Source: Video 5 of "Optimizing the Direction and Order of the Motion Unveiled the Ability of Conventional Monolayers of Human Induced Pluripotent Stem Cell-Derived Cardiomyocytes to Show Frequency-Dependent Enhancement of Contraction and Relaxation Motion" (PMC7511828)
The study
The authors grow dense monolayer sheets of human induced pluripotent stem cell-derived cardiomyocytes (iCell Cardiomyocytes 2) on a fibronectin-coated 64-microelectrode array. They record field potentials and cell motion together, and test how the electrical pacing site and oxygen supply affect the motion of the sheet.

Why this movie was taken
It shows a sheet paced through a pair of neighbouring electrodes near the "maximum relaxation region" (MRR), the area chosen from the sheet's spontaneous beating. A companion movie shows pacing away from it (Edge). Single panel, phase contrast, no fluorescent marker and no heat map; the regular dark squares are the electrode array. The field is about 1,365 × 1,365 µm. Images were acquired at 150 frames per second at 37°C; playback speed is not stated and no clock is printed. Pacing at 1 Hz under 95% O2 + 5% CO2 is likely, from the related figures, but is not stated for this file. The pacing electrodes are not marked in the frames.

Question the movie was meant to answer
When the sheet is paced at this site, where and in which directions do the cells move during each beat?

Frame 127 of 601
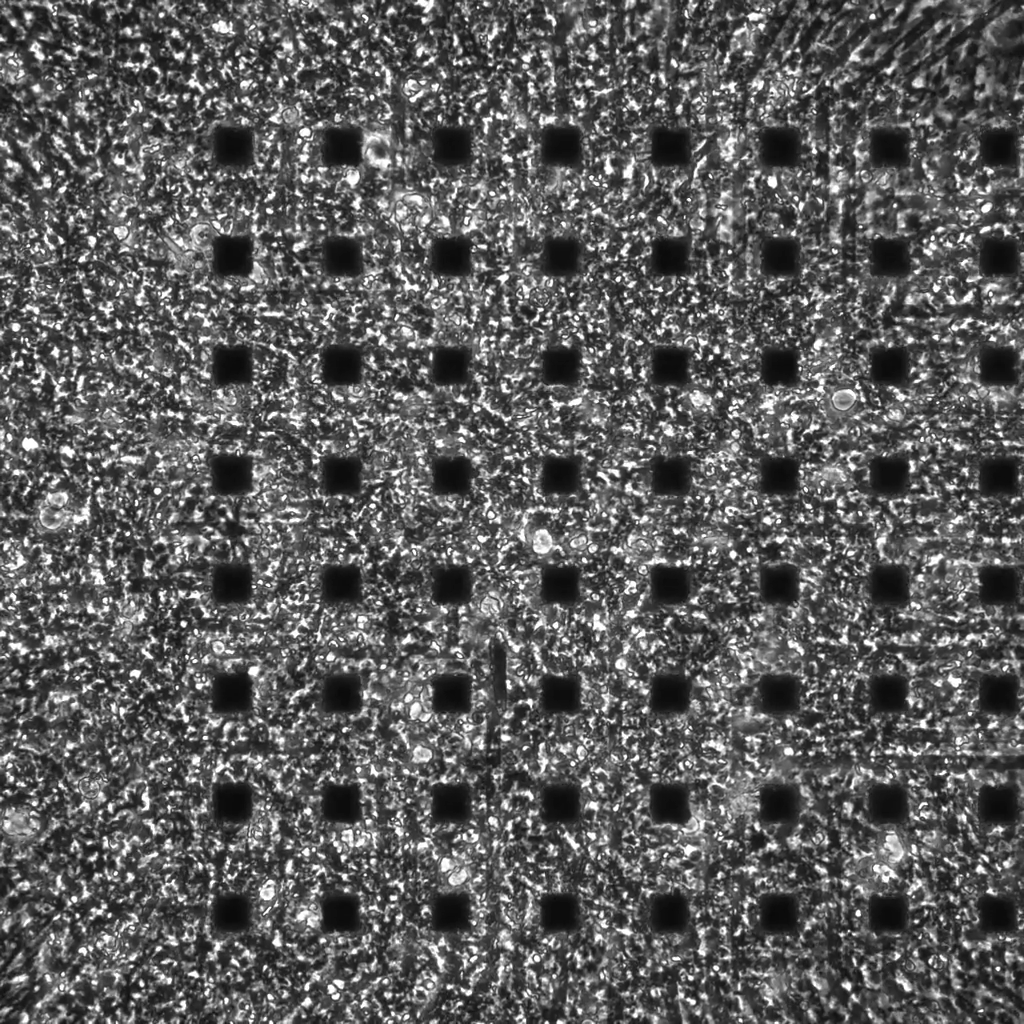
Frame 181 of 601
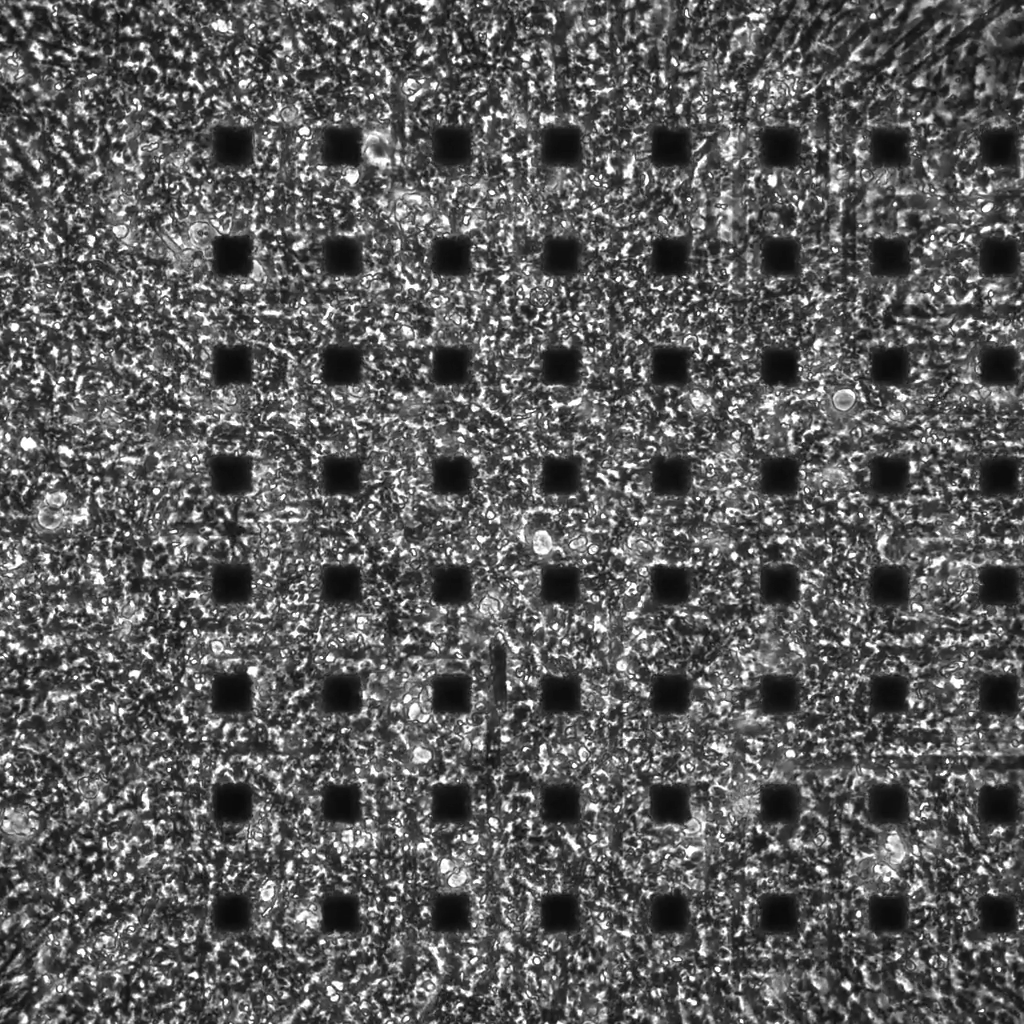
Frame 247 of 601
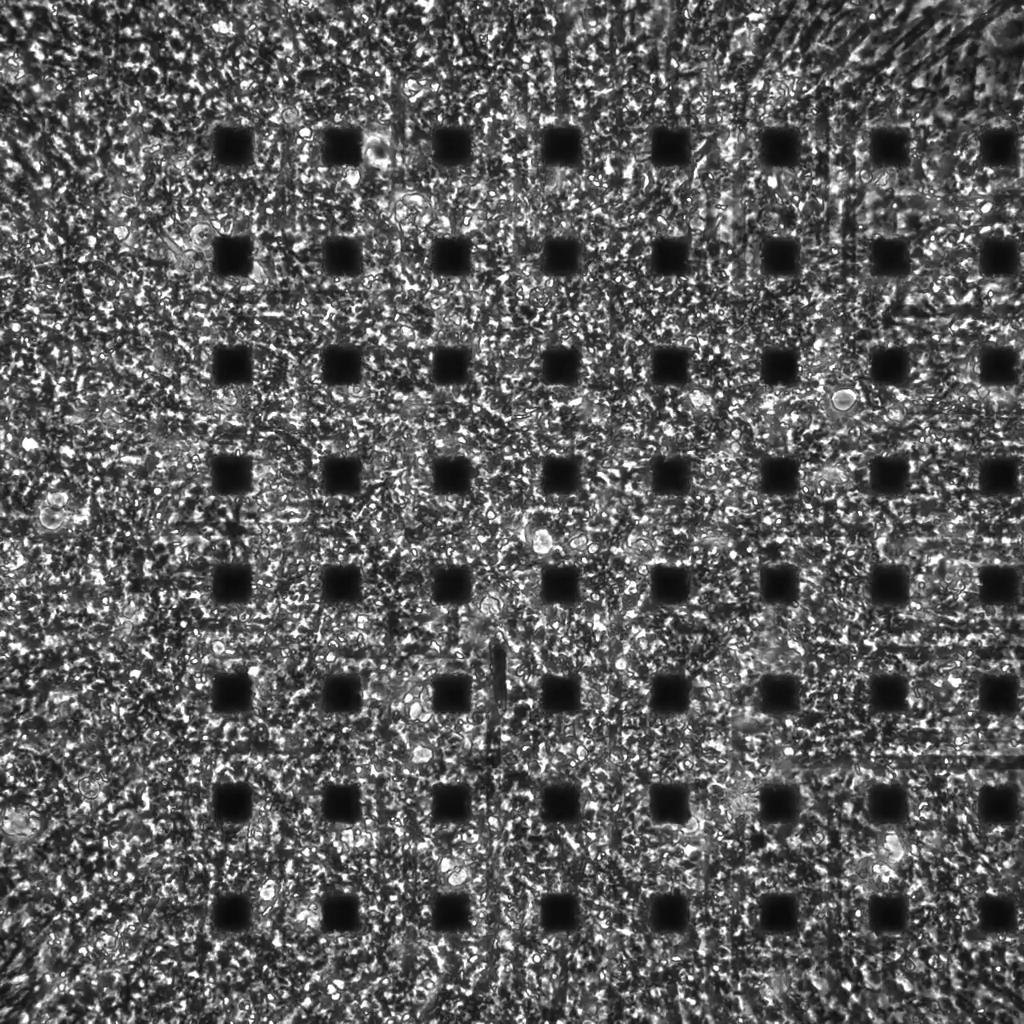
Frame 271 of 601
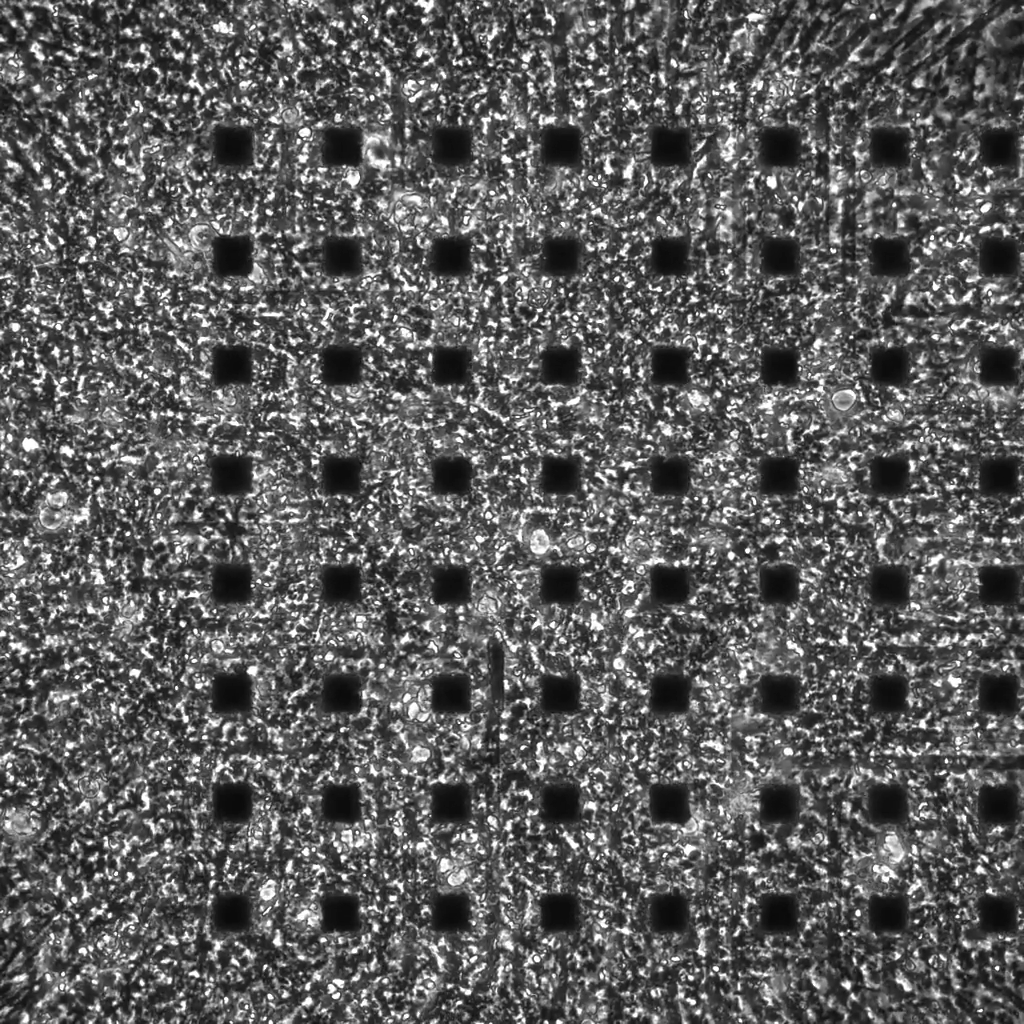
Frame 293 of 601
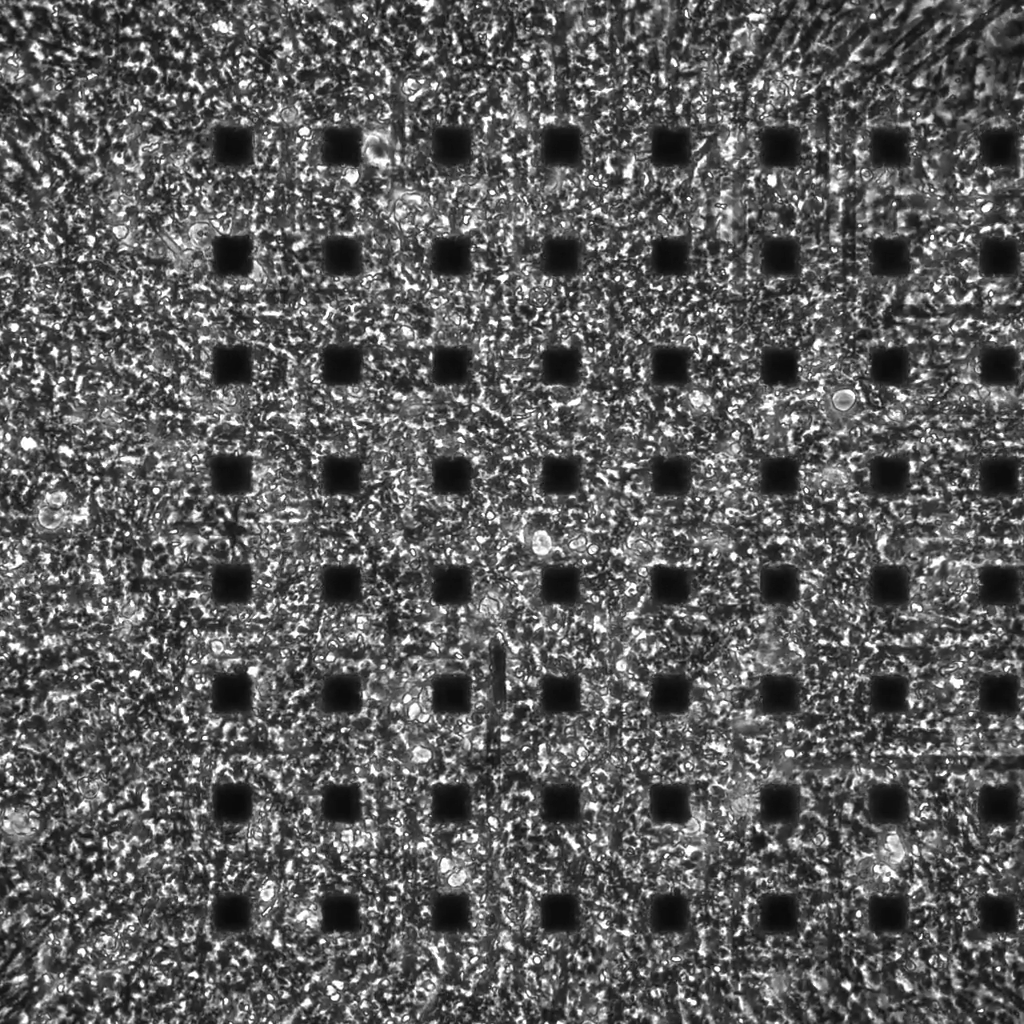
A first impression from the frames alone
The maximum relaxation region may be a mechanical border between opposing groups, not the cells that relax fastest. The fastest recoil, about 0.3 µm per frame, occurs in the same central tissue that is pulled both ways during the beat and then overshoots rest. Such tissue combines its own release with a loss of pull on one side and a continuing pull on the other, so its speed can be highest without intrinsically fast calcium removal or cross-bridge detachment. If so, choosing a pacing site by relaxation speed selects a place in the force network. The identification of this tissue as the MRR is itself inferred, because the site is not marked.

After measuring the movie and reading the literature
Fastest-moving heart-cell patch is not fastest-lengthening patch
In 10 of 10 beats of one sheet of human stem-cell heart cells, the patch that moved fastest during relaxation was not, at that moment, the tissue re-lengthening fastest; tissue behind it then stretched past its resting size while tissue ahead stayed shortened.

No calcium, force or local inhibition was recorded, so why this tissue moves fastest is untested, and everything below comes from one sheet.

The observation holds. In the MRR-paced movie the fastest recoil is a broad lower-central patch, 46-48 frames into each beat, in 5 of 5 beats. The patch is first carried up and left by about 2.2 µm, shoots past rest by about 2 µm, mainly to the right, and returns. The paper's speed map shows the same patch, but the pacing electrodes drawn in its figure are about 370-415 µm away.

The reader's idea can be tested in part by asking where tissue actually lengthens fastest. At peak speed the patch lengthens at an ordinary rate in 10 of 10 beats, spontaneous, MRR-paced and Edge-paced together (33rd-60th percentile), and speed and lengthening rate are weakly negatively related across the field. Speed is therefore a poor guide to local relaxation in this sheet.

Evidence for two opposing groups is weaker. In 10 of 10 beats tissue behind the patch ends larger than at rest while tissue ahead ends smaller, and upper-left tissue lengthens before lower-right in 9 of 9 beats measured. With negligible inertia I infer that the lower-right still pulls after the upper-left has let go. The patch stays within about 70 µm when the activation pattern changes, although its direction turns about 40°.

Several measurements count against a strong version. Opposite strains also occur at 30-46% of other positions, and in the main movie the hotspot's contrast is only in the 91st-93rd percentile. The patch's own lengthening follows 50-100 ms later and is then fairly fast, 64th-91st percentile. Any smoothly sliding patch shows expansion behind and compression ahead (synthetic test). The lower-right is barely stretched during contraction. The patch is mobile in other phases too, so loose attachment is a serious rival or partner.

The source paper reads the high central speed as fast calcium uptake, adds that the centre "may be passively stretched", and already draws the late reversal of motion. PMC9299844 explains complex motion on rigid substrate by unequal neighbours stretching one another. What remains is a measured separation of speed from lengthening: a new case of a known kind, useful as a warning against locating fast-relaxing cells from a speed map. Calcium decay and strain mapped together, with the lower-right locally inhibited, would decide.

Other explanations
1) Intrinsically fastest calcium removal at the centre (the paper's first reading). For: position nearly independent of pacing; later lengthening 64th-91st percentile. Against: ordinary lengthening at peak speed in 10 of 10 beats; in beat averages the fastest lengthening lies at (132,324) px in MRR and about (556,560) px in the other two, and peaks at 42-44 frames against 52-57. Note that (556,560) is only about 150-170 µm from the hotspot. Calcium unmeasured. About 20%.

2) A compliant, loosely attached patch. For: nearly fixed position, mobile in several phases. Against: the late-contraction maximum lies elsewhere under MRR and Edge pacing ((546,555), (440,688)). Adhesion unmeasured. Could coexist with a border; about 35% as a major contributor.

3) Passive recoil of stretched lower-right tissue. Against: +0.1% stretch, then -0.4 to -0.5% below rest. About 10% as sole cause.

4) Tracking or focus artefact. Against: static electrodes, synthetic recovery, rest strain near zero, 10 of 10 beats. Focus change during the beat is not tested directly. About 3%.

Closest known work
PMC9299844 (opened) is the nearest outside the source: hiPSC-CM monolayers on rigid substrate move in several phases despite uniform action potentials, and a model has strong cells shortening while neighbours are stretched, then the reverse. Same: unequal groups acting on each other shape the motion. Differs: arrays of up to five cells in the high-calcium phase; in the passages read, no relaxation-speed hotspot or strain map across hundreds of µm.

PMC7511828 (source, opened): speed hotspot, late reversal of motion, and the remark on passive stretch.

What is left as new: measured lengthening against speed, and opposite strains past rest either side of the hotspot, in one sheet.

PMC13574337 and PMC5805275: abstract openings only.

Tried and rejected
Frame differences and unsmoothed speed maps: uneven between frames through compression or resampling. One smoothing scale for strain: repeated at three, same conclusion. "Hotspot cells lengthen slowly": rejected. "The border pattern is unique to the hotspot": rejected, 30-46% of other positions show the same signs. Clear lower-right stretch in contraction (+0.5%): shrank to +0.1% over a wider region. Literature searches: checks.

